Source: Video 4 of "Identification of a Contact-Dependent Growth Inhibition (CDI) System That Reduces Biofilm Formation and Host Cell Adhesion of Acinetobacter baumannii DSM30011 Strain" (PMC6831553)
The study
CDI systems deliver the C-terminal toxin domain of a CdiA protein into neighbouring bacteria; a CdiI immunity protein is encoded beside it. The authors produce these domains inside Escherichia coli and follow the cells by live microscopy.

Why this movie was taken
It is one of a pair, with and without CdiI2. Here E. coli MG1655 produces the toxin domain CdiA2-CT (arabinose-inducible plasmid) together with its partner CdiI2 (second plasmid). Green is RecA-GFP, made alongside untagged RecA from chromosomal recA promoters; RecA is reported to gather into large intracellular structures when DNA is damaged. Grey is the transmitted-light image of the cells. Single panel, wide-field microscopy in a microfluidic chamber at 37°C with 1% arabinose medium, one image every 10 min; printed clock 0 to 190 min. Scale bar 5 µm.

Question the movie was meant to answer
When CdiA2-CT and CdiI2 are produced together, how is RecA-GFP distributed in the cells over time, and what happens to the cells' growth and division?

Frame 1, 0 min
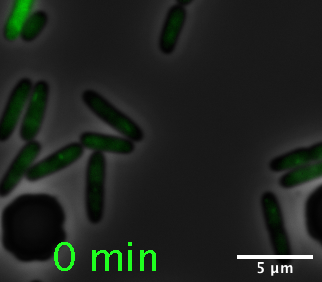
These E. coli cells carry both halves of a toxin-immunity pair: CdiA2-CT, switched on by arabinose, and CdiI2, which should bind and neutralise it. Making the toxin inside the cell bypasses contact delivery, so the movie tests immunity directly. RecA is the damage sensor. It normally spreads through the cell and assembles on single-stranded DNA at broken or stalled replication forks. Those filaments trigger LexA self-cleavage, which derepresses the SOS genes, including recA itself and the division inhibitor SulA. Unneutralised DNA damage should therefore gather RecA-GFP into large structures, raise its level and probably make cells filament. Effective immunity should leave RecA dispersed and division running.

At the start, the cells look largely unstressed. Most are smooth rods about 3.5–5 µm long, none of those fully in view filamentous, and RecA-GFP is dim and diffuse. A few hold a small faint focus, such as the one near the middle of an obliquely lying rod; such spots also occur in healthy cells, at forks under routine repair or as RecA storage clusters. One cell at the field's edge is far brighter throughout, probably from spontaneous SOS induction, though its cause cannot be read from one frame. Whether the cells are growing also needs later frames.

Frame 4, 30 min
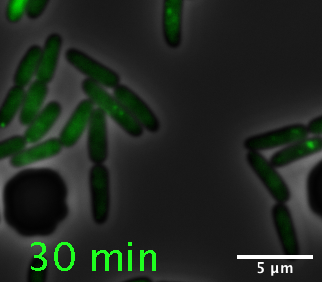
The population is growing and dividing, as expected if CdiI2 is holding the toxin in check. Six of the seven rods in the main cluster complete division within 30 min: the lowest one pinches at midcell by 10 min, separates by about 20 min, and its daughters are already elongating. The seventh started as a short rod and grew from about 3.5 to 5 µm without dividing, which fits a cell earlier in its cycle rather than a division block. These lengths imply a doubling time of roughly 45–55 min.

RecA-GFP remains mostly dispersed but restless, with more assemblies at 20 min than at the start. The undivided cell forms an elongated RecA structure then that has broken into small spots by 30 min; a newborn in the cluster shows a looped patch that shrinks to a faint polar spot; and the isolated cell gains two foci, one of them bright near its pole, that have given way to faint patches at 30. The focus noted earlier is gone by 10 min. Such turnover suggests repair that resolves, probably at stalled forks. A cell in the other group holds a brighter focus at 30 min. Diffuse RecA-GFP rises slightly in several cells but hardly in the lowest lineage, so any SOS induction is mild and uneven.

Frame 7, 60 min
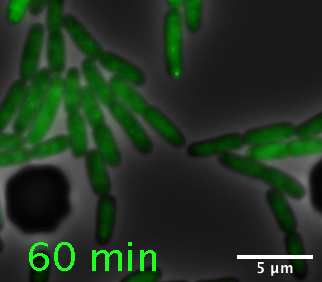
A second round of division is passing through the population while many cells clear RecA structures, so damage or fork stalling appears mostly brief and repairable. Both daughters of the lowest cell, separated at about 20 min, have divided or deeply constricted by 60 min, an interval of about 40 min. The rod that had not divided before does so too, after reaching nearly 6 µm, so its early RecA structure may have cost it a short delay. Its neighbour carries a focus at 40 min and a faint elongated patch at 50, yet is two cells with no structure at 60. In the other group, a bright focus splits into several spots, which disperse as that cell constricts. Elsewhere, repair of a single break takes about 15 min (PMC8443446), which such lifetimes would fit.

Not every lineage keeps pace. The newborn that held a looped RecA patch at 20 min is now evenly bright and undivided at about 4.5 µm. The isolated cell gains a patch beside its young pole at 50 min and a new spot at the opposite pole at 60, while its diffuse RecA rises more than threefold from the start. Both look like SOS induction, though SulA itself is not reported.

Diffuse RecA-GFP also rises two- to threefold in edge cells without structures. Mild SOS is possible, but the toxin-only companion shows a smaller average rise over this hour, so residual toxin need not be the cause.

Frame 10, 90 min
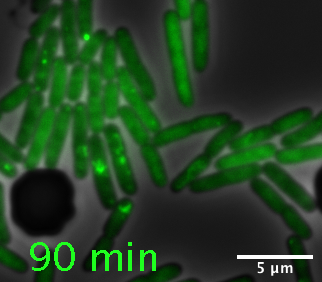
A third round of division is under way, finished in some lineages and still pending in others, while RecA assembles in more cells and more extensively. Replication stress or damage therefore still arises cell by cell, but without stopping the population. In the lowest part of the main cluster, one sister builds an elongated RecA structure at 80 min that is large and bright by 90, and it shows no constriction. The other sister constricts by 90 min despite a new patch at its pole. Two neighbouring cells hold several spots each, perhaps bundles breaking up or multiple damaged sites, and new foci also appear in cells at the far side of the cluster.

Earlier structures again resolve. In the right-hand group, one newborn's elongated focus at 70 min has dispersed by 80, and in the main cluster a cell with spots at 70 min clears them and divides by 90. The bright cell of the cluster, undivided at 60 min, reaches about 5.4 µm and is two cells by 80.

The isolated bright cell forms a band of RecA across its body at 70 min that is gone by 80. Its polar spot fades, and it grows to about 6 µm by 90 without constricting, probably a SOS-linked delay. Residual toxin activity could explain this, but ordinary fork stalling remains possible without a toxin-free control.

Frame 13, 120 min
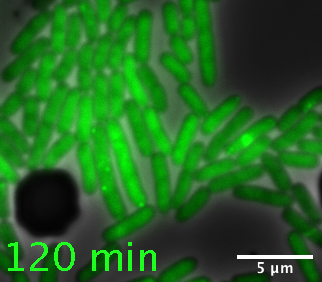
The cells keep recovering: RecA structures mostly disassemble and division continues, though checkpoint exit can lag behind. This is what effective neutralisation by CdiI2 would allow. The isolated bright cell shows it best. It divides by 100 min and both daughters divide by 120, giving four short cells, so its delay was temporary; growth had continued and division caught up, probably as SulA was degraded by Lon.

In the lowest cells, the elongated RecA structure condenses into a compact focus at 100 min, persists at 110 and has broken into small spots by 120. Its neighbour carries midcell and polar foci, then becomes bright throughout as they fade or vanish. Both grow from about 4.7 µm to just over 6 µm without clear constriction, suggesting that released and newly made RecA fills the cell before division resumes. The spotted cell beside them clears its foci and divides.

New structures still arise. A bright focus at the cluster's open edge is present at 100 min and gone by 110, others appear deeper in the cluster at 110 and have faded by 120, and a right-hand cell keeps a large focus from 100 min onward. Diffuse RecA-GFP rises again, more than doubling since 80 min even in the lowest rod at the cluster's edge, so neighbours' blur exaggerates the increase but does not create it.

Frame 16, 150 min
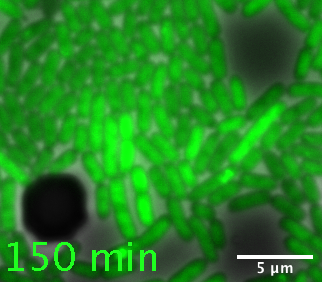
Damage stays survivable, and the two delayed cells low in the main cluster now resume division. The brighter one splits by 130–140 min, and both daughters are deeply constricted or divided again by 150. Its spotted neighbour loses its foci by 130, divides by 140, and one daughter is pinching at 150. Two septations so close together suggest that growth and chromosome replication had continued while SulA probably blocked FtsZ, leaving several division sites ready. After UV damage, too, RecA bundles are taken apart before division resumes (PMC6363387). The descendants stay bright, probably because RecA is long-lived and mainly diluted by growth, so high RecA-GFP here partly records past SOS.

The right-hand cell follows the same sequence later: its focus thickens into a bundle at 130, disperses into intense signal throughout the cell by 140, yet it remains undivided at nearly 5 µm at 150. Nearby, another cell assembles a new focus at 130 that persists as a bright patch, so stalling or damage still arises sporadically. Elsewhere, short, evenly labelled cells pack most of the field, showing sustained proliferation.

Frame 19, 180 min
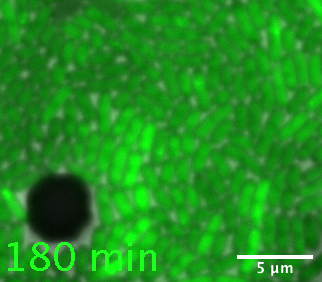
The last delayed lineage being followed completes recovery, so even its large RecA bundle marked damage that repair could clear. The bright right-hand cell, still undivided at 150 min, begins to constrict at about 160 and is two cells by 170; its upper daughter is narrowing again by 180. Closely spaced septations again suggest a lifted checkpoint rather than halted growth. RecA-GFP in these descendants dims slightly, as expected if new synthesis falls and existing protein is shared out. The compact patch in the neighbouring cell is gone by 160, while a small focus appears in another cell at 170 and becomes a weaker patch by 180, so sporadic stalling continues.

Proliferation fills the remaining gaps. Many cells are now only about 1.5–2.5 µm long, well below the starting rods: perhaps division is outpacing elongation as nutrients fall, though tilting in the crowded layer would also shorten them. Overlapping blur makes diffuse RecA-GFP an unreliable SOS measure here.

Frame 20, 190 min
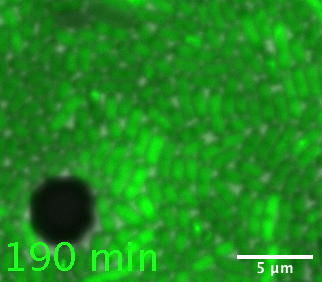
The population ends still crowding outward and dividing, with RecA dispersed in most cells, so any DNA damage remains within what repair can handle. In the right-hand recovered lineage, the upper bright daughter stays about 2.6–3 µm long but keeps a midcell constriction, and the cell beside it is pinched at midcell too. Packed cells stream past the chamber pillar by about 0.3–1.5 µm in 10 min, probably pushed by continuing growth.

The weak RecA patch seen at 180 min seems to have dispersed, while compact foci appear in a few other scattered cells, one of them sharp and small between the pillar and the recovered lineage. These could be newly stalled forks, though cells tipped upright could also look like spots, and no later frame shows their fate.

No filaments are evident in the resolvable layer. By this time in the toxin-only companion movie, growth has long stopped, several cells are undivided at about 7–10 µm and elongated RecA structures persist. That contrast supports neutralisation by CdiI2, which this movie alone could not show.

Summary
RecA reports DNA trouble: it is known to assemble on single-stranded DNA and trigger LexA cleavage, inducing recA and the division inhibitor SulA. CdiI2 is expected to neutralise CdiA2-CT and limit such damage. At 0 min the cells are mostly separate rods with dim, dispersed RecA-GFP and occasional faint foci. They divide repeatedly, many lineages finishing two rounds by 60 min; a third round spreads through the population between about 80 and 110 min. Individual cells assemble RecA structures that usually disperse, more of them around 90–110 min. Larger ones accompany division delays: an isolated cell reaches about 6 µm before dividing by 100 min; two cells low in the main cluster pass 6 µm by 120, and their lineages resume division by 150. A right-hand cell holds a large focus from 100 min, is bright throughout and undivided at 150, then divides by 170. Temporary SulA inhibition probably explains these delays, but SulA was not measured. Diffuse RecA-GFP rises while the population fills the field. At 190 min most resolvable cells are short, with dispersed RecA.

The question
With CdiA2-CT and CdiI2 produced together, RecA-GFP stays mainly dispersed, although diffuse signal rises and a minority of cells form foci or bundles, often transient. Cells keep growing and dividing; the delays followed were temporary. The movie answers the descriptive question clearly until about 150 min, and partly afterwards because crowding blurs individual cells. Frames at 0, 60 and 120 min show proliferation with mostly dispersed RecA; 120 to 170 min shows structures and delayed division resolving. The toxin-only companion differs sharply: most cells gain several foci together at 30 min, growth stops by about 100 min, several cells stay undivided at about 7–10 µm, and elongated RecA structures persist at 190. This supports protection by CdiI2, from one field per condition. Whether the remaining sporadic structures reflect residual toxin still needs toxin-free controls and proof that both proteins are made.

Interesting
First, several cells turn a RecA structure into bright dispersed signal, then divide, often in quick succession, and their descendants stay bright. The earliest example holds a looped patch at 20 min, is bright by 60 and divides by 80. RecA may persist as a record of past SOS, diluted by growth. Foci followed by bright, dividing cells also appear in the companion movie of CdiA1-CT with CdiI1, so the sequence is not peculiar to CdiA2-CT. I am fairly sure of the sequence, less of the cause; combine a sulA promoter reporter with lineage tracking, and test a sulA deletion.

Second, diffuse RecA-GFP rises two- to threefold by 60 min even in edge cells without structures, so crowding blur cannot be the whole explanation. Average cell signal rises about threefold by 120 min here but only about 1.4-fold in the toxin-only movie, which argues against toxin damage as the main cause, if the displays are comparable. Chamber adaptation, growth conditions or light stress could contribute. I am moderately sure it is biological; compare inactive toxin, CdiI2 alone, uncleavable LexA and reduced illumination.

Third, many cells are already only about 2–3 µm long at 120 min, while open space remains, so tilting in the crowded layer is unlikely to explain all the shortening. The CdiA1-CT/CdiI1 movie also ends with short cells, there with gaps between them. Local nutrient limitation could reduce division size. I am moderately sure of the shortening, unsure of the cause; vary flow and measure length in single-file channels.

